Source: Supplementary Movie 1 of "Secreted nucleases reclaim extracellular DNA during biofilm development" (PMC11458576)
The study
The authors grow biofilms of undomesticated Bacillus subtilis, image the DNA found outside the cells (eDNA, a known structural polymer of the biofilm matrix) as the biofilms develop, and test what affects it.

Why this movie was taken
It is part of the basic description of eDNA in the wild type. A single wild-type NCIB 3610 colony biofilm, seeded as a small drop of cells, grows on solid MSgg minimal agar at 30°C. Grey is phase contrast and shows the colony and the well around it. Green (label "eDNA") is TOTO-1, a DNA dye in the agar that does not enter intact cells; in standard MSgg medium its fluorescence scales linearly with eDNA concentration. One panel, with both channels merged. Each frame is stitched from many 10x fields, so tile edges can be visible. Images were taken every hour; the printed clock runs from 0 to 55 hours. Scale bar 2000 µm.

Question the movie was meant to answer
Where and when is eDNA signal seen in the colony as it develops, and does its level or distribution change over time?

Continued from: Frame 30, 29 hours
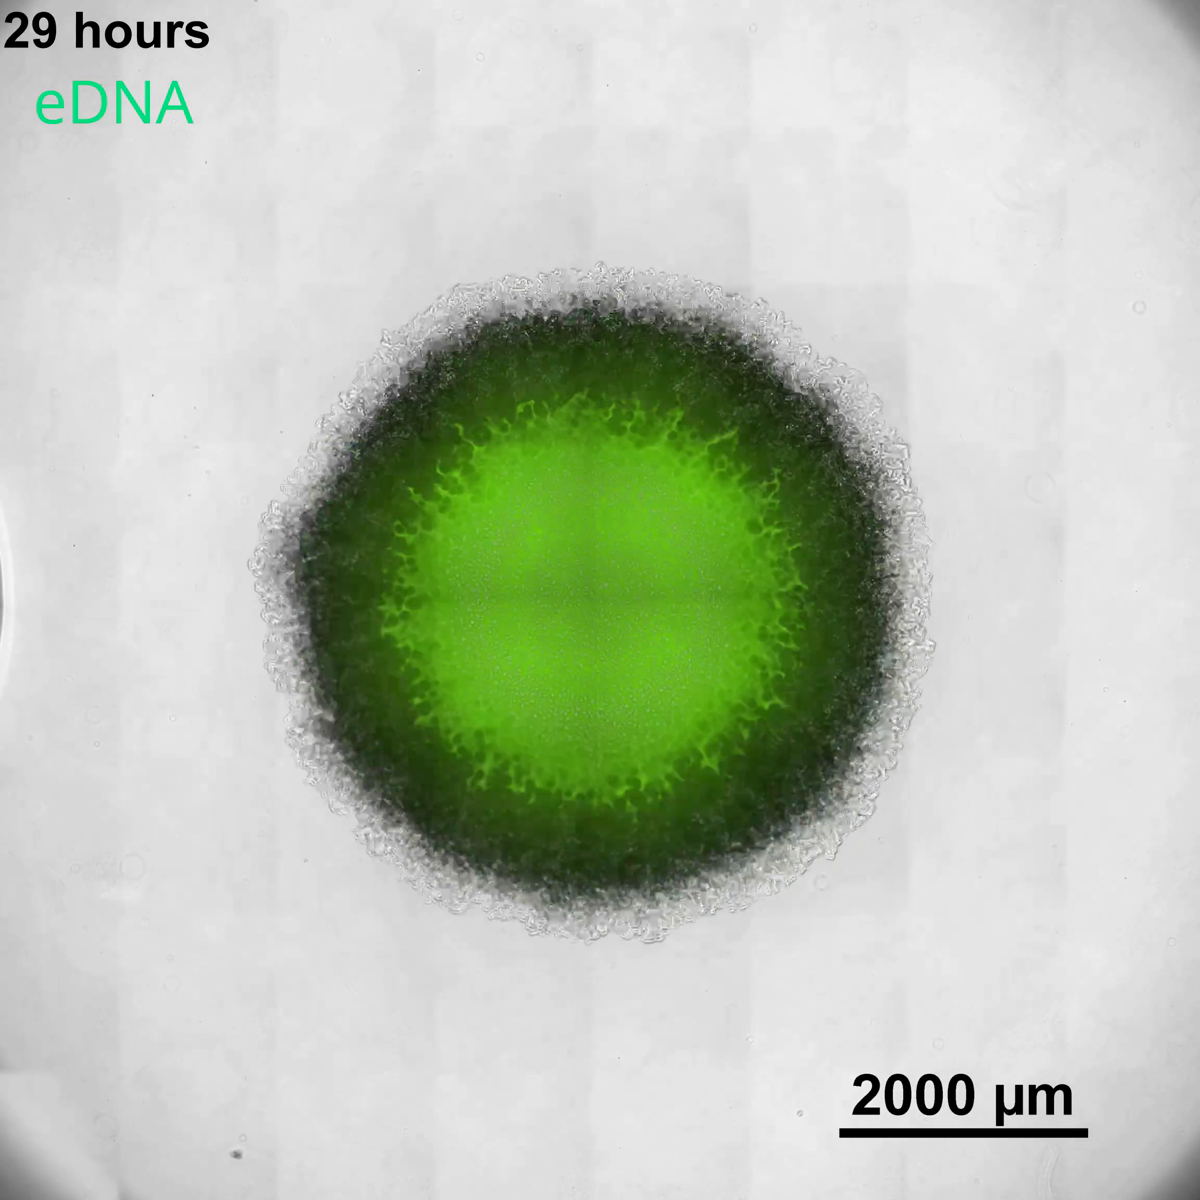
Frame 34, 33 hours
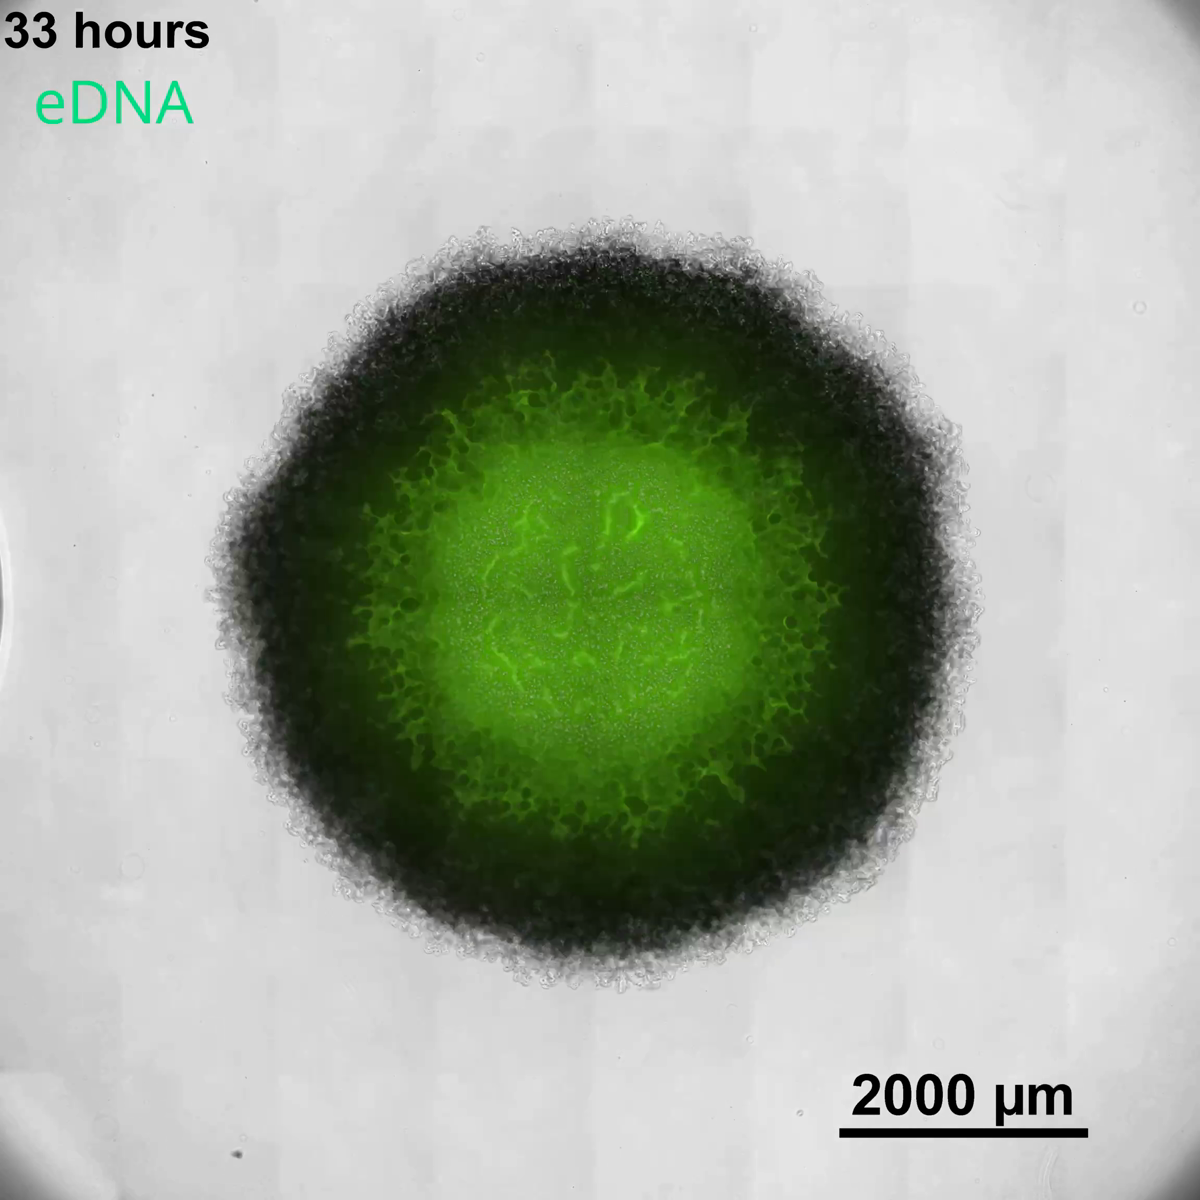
The biofilm is shifting from a uniform eDNA pool to structured deposits. The diffuse core keeps dimming until about 31 hours and then holds nearly steady inside the drop footprint, while the zone just outside it goes on fading. As the fall stops, new TOTO-1 strands appear in the core: faint at 31 hours, distinct at 32, bright and curved by 33. They lie almost entirely within a zone about 1.8-2.0 mm across, close to the original drop's footprint, so the oldest region behaves differently again. Elsewhere in B. subtilis, local cell death and compression produce wrinkles; these strands are probably early folds that release or gather eDNA, although thicker biomass alone could brighten them.

Around the core, the branches become a mesh enclosing dim pockets and reach about 4.0 mm across. Recognizable strands are carried outward by roughly 10-50 micrometres an hour, faster with distance from the centre, as the colony widens from about 5.4 to 6.2 mm, so the film there stretches and carries its matrix along. The core strands stay in place, so the oldest film is already held to its site.

A fall that stops in the core while continuing around it is hard to explain by uniform dye bleaching, so loss of DNA looks more likely. The outer biofilm still gains little signal.

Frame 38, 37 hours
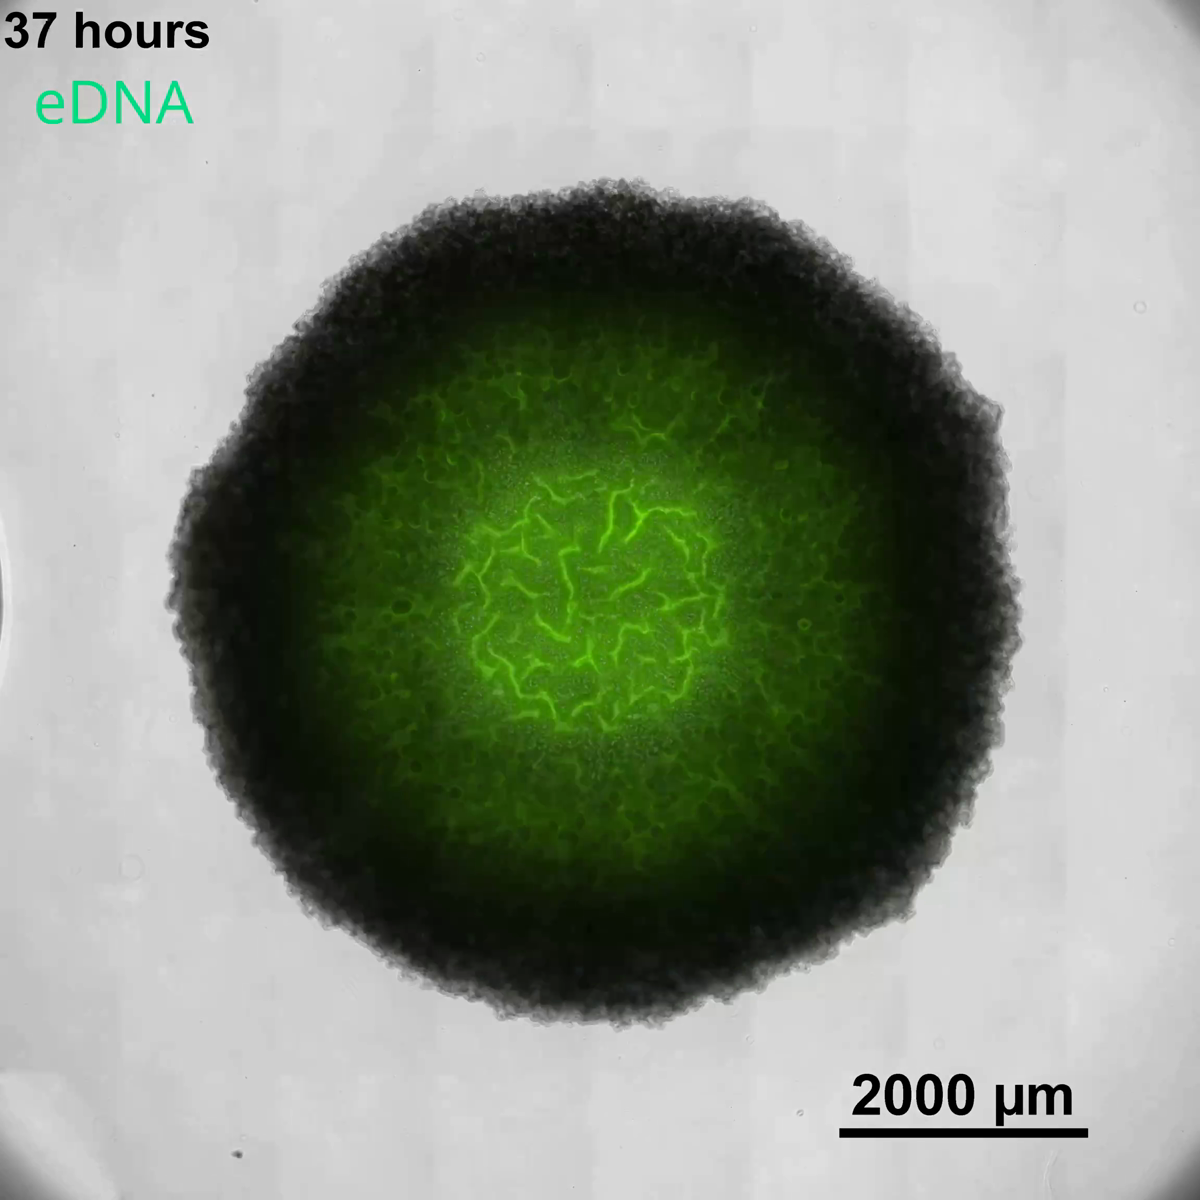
The oldest part of the biofilm is concentrating its TOTO-1 signal into a connected network, while eDNA signal just around it becomes weaker and more diffuse. Central strands lengthen, brighten and join in place, the background between them dims slightly, and many trace an arc near the old drop edge. The network now spans about 2.1-2.2 mm, close to where the first eDNA ring formed. This strengthens the wrinkle reading: a stiffening, confined film probably buckles there, with folds gathering or releasing DNA, although extra thickness could brighten them too.

The core's sharp border dissolves by 35-36 hours. The surrounding mesh dims and loses contrast as dim signal reaches about 4.8 mm across, but its main branches can still be followed while growth carries them outward by about 15-50 micrometres an hour. Dispersal or nuclease loss could explain the lower contrast; so could stretching, or blur through thickening biomass. Uniform bleaching alone cannot, because the central strands brighten.

The colony widens steadily from about 6.2 to 6.9 mm, while its pale margin darkens and compacts, probably as cells and matrix pile up closer to the front.

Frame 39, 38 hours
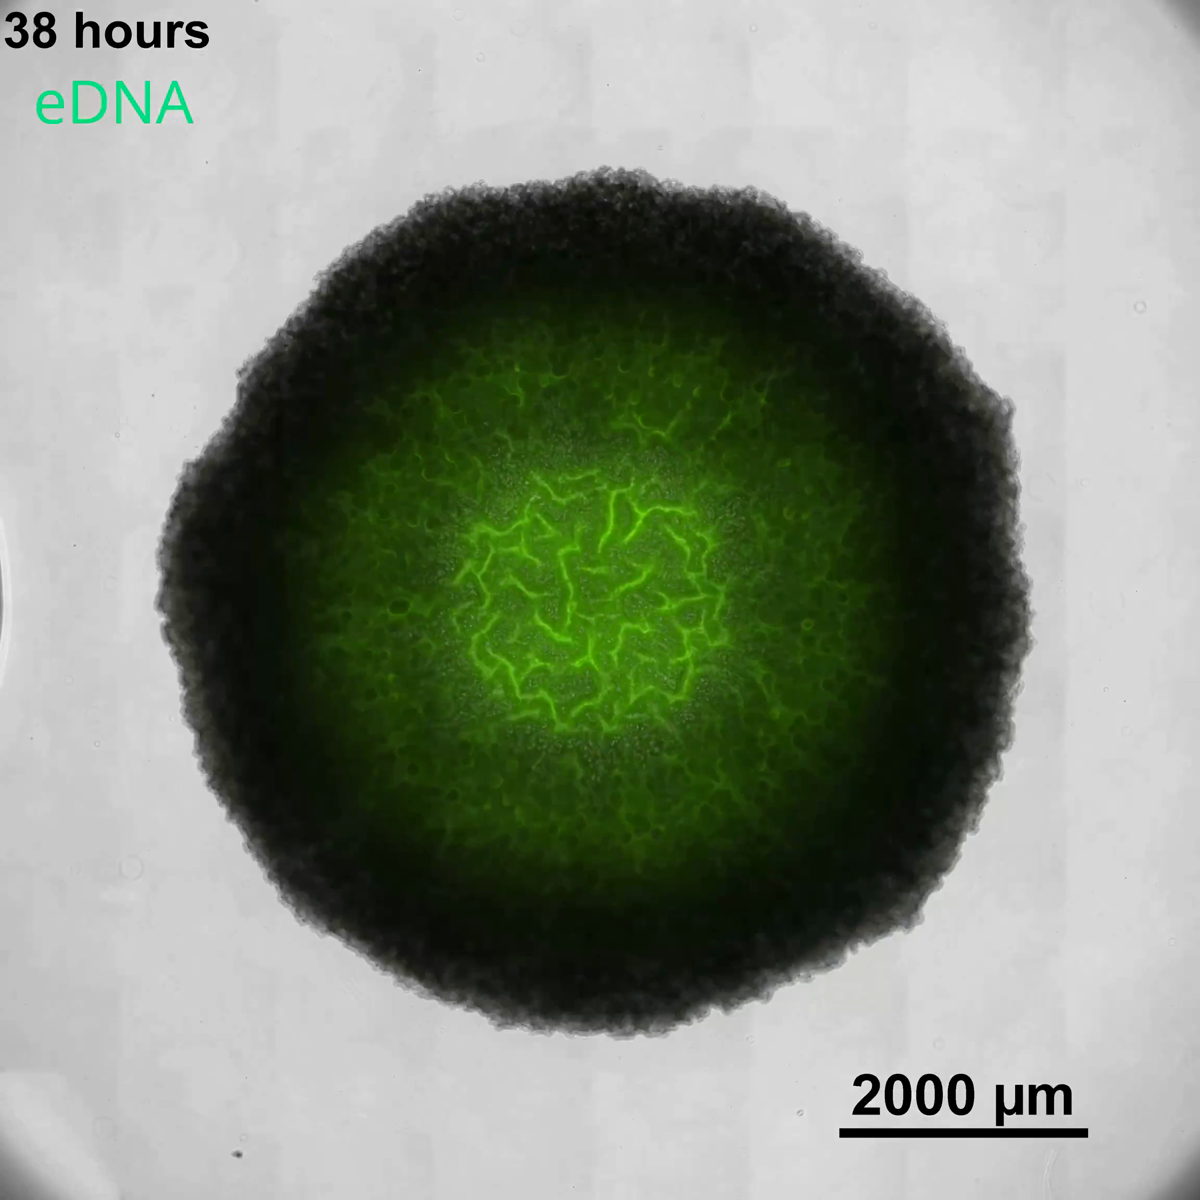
The colony is still growing at its rim, while its oldest part holds a nearly fixed pattern of eDNA. It widens from about 6.8 to 7.0 mm, and the margin advances roughly 0.09 mm on each side. The central TOTO-1 strands keep their shapes, junctions and positions, with no clear new branches. Recognizable features in the surrounding mesh shift by only a few hundredths of a millimetre, so most expansion now arises in the outer biofilm, probably where cells still reach fresh nutrients. The centre behaves like a set film, as expected if matrix has stiffened its folds.

The strands hold their brightness while the film between them dims slightly, so DNA there is probably either bound in matrix or replaced as fast as it is lost. Several branches outside the core also persist, carried outward with the film. The dim surrounding signal barely spreads, and the growing outer zone still shows almost none, although dense biomass could hide weak signal.

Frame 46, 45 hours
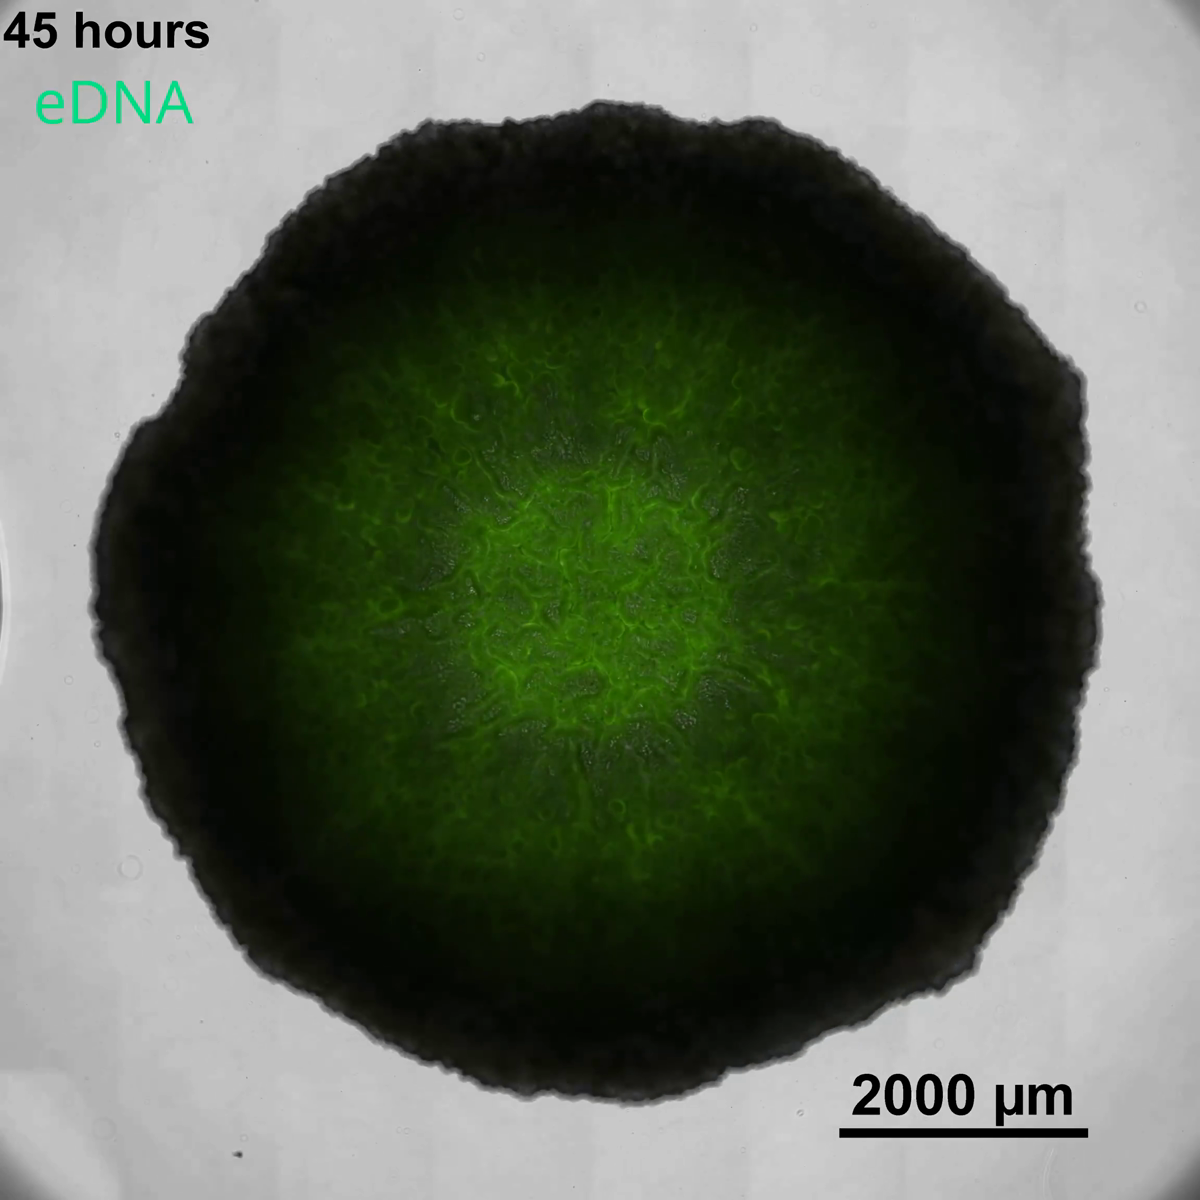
The biofilm's oldest region is losing its bright eDNA network while the folds that carried it stay where they were. TOTO-1 strands there are still crisp at 39 hours and dim from 40; by 45 hours they are thin fragments on the same sites, in the same roughly 2.2 mm footprint, and their excess over the film between them has fallen by about two thirds. Average core signal drops by over a quarter, fastest before 42 hours. Nuclease loss or slower release could reduce the DNA, but folds that thicken or rise out of focus would also dim their strands.

Signal over the whole colony hardly changes, because the zone outside the core slowly gains: faint TOTO-1 signal spreads from about 4.9 to 5.4 mm across. The pool is therefore being redistributed, by new release farther out, by spreading, or both. Around the core, short, roughly radial folds and grainy pockets become clearer, and the outward drift of the film there slows to about 10 micrometres an hour, so buckling has probably spread outward as the film becomes confined.

The colony keeps expanding steadily, from about 7.0 to 8.1 mm. Its looped rim becomes smoother and darker, probably as cells and matrix fill gaps between chains, and the broad young margin remains nearly without visible eDNA.

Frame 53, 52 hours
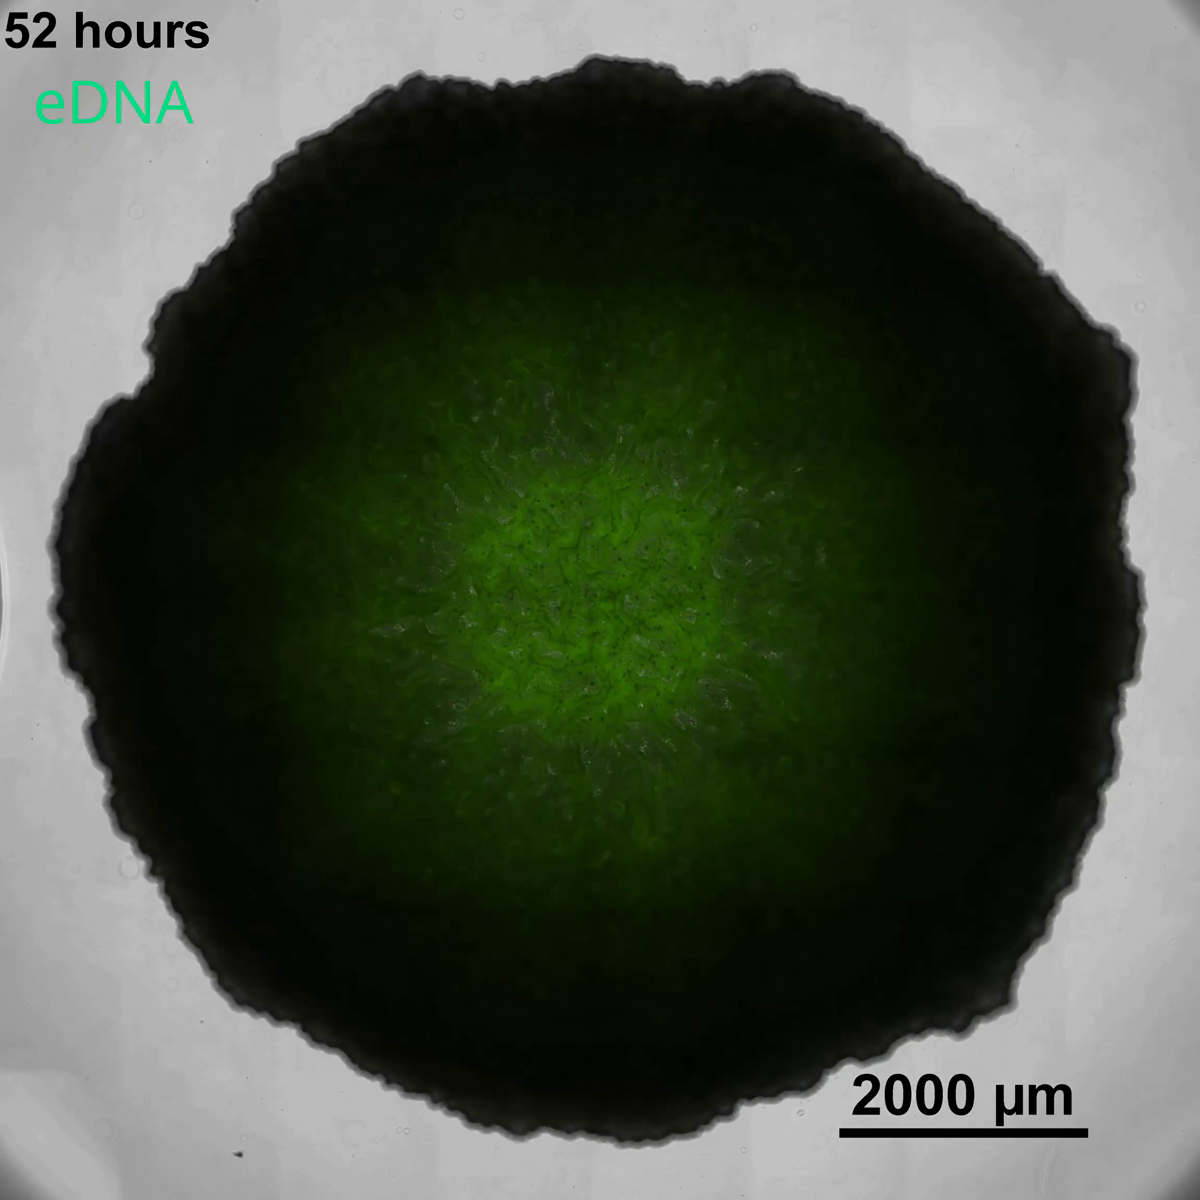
The biofilm is losing its patterned eDNA signal as it matures, but the oldest region keeps the most. The TOTO-1 strands outside the core fade, and by 50 hours most have blurred into a weak haze that then dims. In the core, the last strand fragments match the surrounding film by about 48 hours, and from 50 hours their sites are marked instead by fine, winding dark creases. The early eDNA strands therefore lay along folds that still exist; what has changed is the signal on them, within the same roughly 2.2 mm.

The creases and the radial folds around the core look sharp, so a simple loss of focus is unlikely. A fold that deepens or thickens could become dark and hide dye inside it, so masking is a serious alternative to loss. Nucleases may also be cutting strand-bound DNA into pieces that spread. Small dark specks also appear among the creases; they could be pits, droplets or raised cell clusters.

Expansion slows: the colony widens from about 8.1 to 8.8 mm, against about 1.1 mm over the previous seven hours, probably as nutrients run down. The margin still shows no clear eDNA signal, though its opacity could mask a weak one.

